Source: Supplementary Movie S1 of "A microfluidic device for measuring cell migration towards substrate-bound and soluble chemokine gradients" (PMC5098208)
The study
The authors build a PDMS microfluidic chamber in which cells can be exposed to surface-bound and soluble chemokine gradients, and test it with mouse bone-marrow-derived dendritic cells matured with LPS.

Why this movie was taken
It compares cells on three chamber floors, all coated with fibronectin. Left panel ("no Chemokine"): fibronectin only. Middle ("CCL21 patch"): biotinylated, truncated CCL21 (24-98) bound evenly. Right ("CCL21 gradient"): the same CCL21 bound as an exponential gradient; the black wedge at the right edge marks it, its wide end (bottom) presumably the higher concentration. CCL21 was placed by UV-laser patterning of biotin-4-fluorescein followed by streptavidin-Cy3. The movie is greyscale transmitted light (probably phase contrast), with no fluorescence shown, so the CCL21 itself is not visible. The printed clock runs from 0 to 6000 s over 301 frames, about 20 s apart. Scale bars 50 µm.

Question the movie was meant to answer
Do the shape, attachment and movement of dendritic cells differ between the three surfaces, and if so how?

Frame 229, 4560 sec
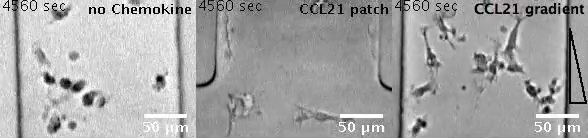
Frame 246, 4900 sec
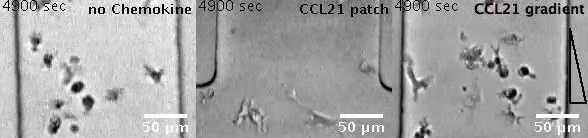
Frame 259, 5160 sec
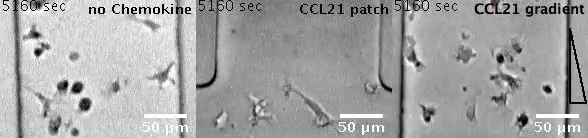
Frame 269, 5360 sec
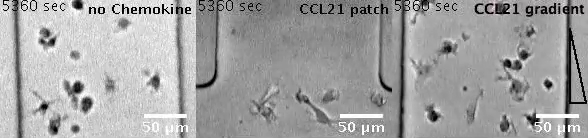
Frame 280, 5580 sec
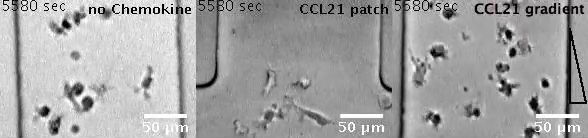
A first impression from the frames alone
The 'inert' round cell is briefly displaced toward a neighbour's process and then returns to its old place, as if elastically tethered. Seen: from about 4380 s this cell holds its place to within roughly 1 µm. At 4900 s, when a pale neighbour's process reaches it, it sits about 5 µm nearer that neighbour. It has partly returned by 4960 s and is back near its old place by 5140-5300 s. An earlier excursion of several µm (about 1360-1880 s), also largely reversed, has no obvious contact in the sampled frames. Notes treat the cell only as inert. Inference: it may be held by a compliant tether to the fibronectin and report pulling by a neighbour, giving cell-cell adhesion and traction without a force sensor. Distances are estimated by eye from the contact sheets.

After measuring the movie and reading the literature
One round cell briefly tugged, then mostly returns
In one event, a small round cell moved about 5 µm toward a neighbour's process over one minute and mostly returned within 20 seconds of their separating, but most other close approaches did not draw it in and several left it somewhere new, so a spring-like tether is not established.

The tests against a general claim come first. An exponential recoil cannot be tested, because the return takes one 20 s frame, and no adhesion blockade or force measurement exists here. Across the movie, contact does not generally draw this cell in: of 9 measurable approaches closer than 7 µm, 2 moved it at least 3 µm toward the neighbour, 4 moved it away and 3 did little. Of its 25 largest steps, 8 pointed toward the nearest neighbour and 13 away. Its steps are larger near neighbours, but without the reported event that difference is weak (+0.19 µm, p = 0.09). The claim kept is therefore one event in one cell.

That event is real. On bare fibronectin a small, pale, round cell first edges about 2 µm away from a process sent up by a cluster cell. It then moves toward the process in three steps, reaching 5.4 µm from its earlier position at frame 246, and goes back by 3.7 µm within one frame. Its peak falls on the closest approach in frames 218-301 and its return on the gap reopening. Outside the event it never moved more than 1.8 µm over three frames in that period. Walls did not jump, neighbouring bodies did not move and return, and the whole outline moved. A neighbour drawing in a loosely held cell and letting go is the simplest reading, but the cell moving itself is not excluded: the paper describes round cells with constant protrusions.

The elastic tether is not established. At rest the cell is attached, moving little more than a static speck. Yet it ranges over about 14 by 17 µm, its spread keeps growing in quiet periods, and of five larger excursions the detector caught, two were reversed and three ended 5-7 µm away. At frames 213-217 it moved about 10 µm to a new place. Of three moves toward a neighbour, two came back and one did not. Early levelling-off (frames 20-45) and the fast return at frame 246 leave some room for springiness.

The other two movies do not settle it: none of 8 viewed candidates was a clear case. The source paper states loose adhesion but, in the parts and figures seen, no pulling or recoil. The nearest work opened shows poorly attached dendritic cells clustering through CD18. What remains new is a single timed draw-in and return, of modest interest.

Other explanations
1. The cell moves itself with unresolved protrusions, about 25%: the paper calls control cells round with constant protrusions, the cell moved before contact, and steps do not generally point to neighbours. Against: timing of this event.
2. Elastic recoil on a substrate tether, about 10%: a form of the best explanation, so it overlaps it. Fits the fast return; relocations and drifting rest position speak against it. An exponential return cannot be tested, as recovery takes one frame.
3. The neighbour draws it in, then pushes it back, about 5%: a clear gap opens at frames 247-248.
4. Local fluid motion, about 5%: neighbouring bodies did not move and return with it, but they may be better attached.
5. Stage jump, overlap or tracking error, under 2%: checks.

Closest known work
Nearest opened: PMC6783514 (passages): human monocyte-derived dendritic cells cluster with each other more on non-adherent surfaces, reduced by CD18 blocking. Same: poorly attached dendritic cells stick together. Differs: endpoint pictures, no displacement. Left as new: one timed draw-in and return, cause untested.
PMC5098208 (source, opened): loose adhesion stated; no pulling found.
PMC8230032 (passages): neutrophil tethers up to about 20 µm that can retract; there flow supplies the force.
PMC3656870 (passages): monocyte adhesion through elastic cytoskeletal links and long viscous tethers; AFM pulling on VCAM-1.
PMC6414652 (abstract only): sudden matrix recoil moves cells in 3D fibres.
Searches in checks gave no direct match.

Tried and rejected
The general claim that contact draws this cell in failed: 2 of 9 approaches toward, 4 of 9 away, and p = 0.09 for larger steps once the event is left out. Tests that could not be run: exponential return (one-frame recovery), beads or dead cells, adhesion blockade. A first whole-movie track followed the wrong cell before about frame 184 and was replaced by early and late tracks; frames 166-183 are left out because other cells cover it. The gap uses an intensity threshold, can miss faint processes and flickers on specks (frames 121-125). The gradient-panel round cell and dot were poor comparisons. The first S2 search was swamped by printed boxes; rerun in a check.

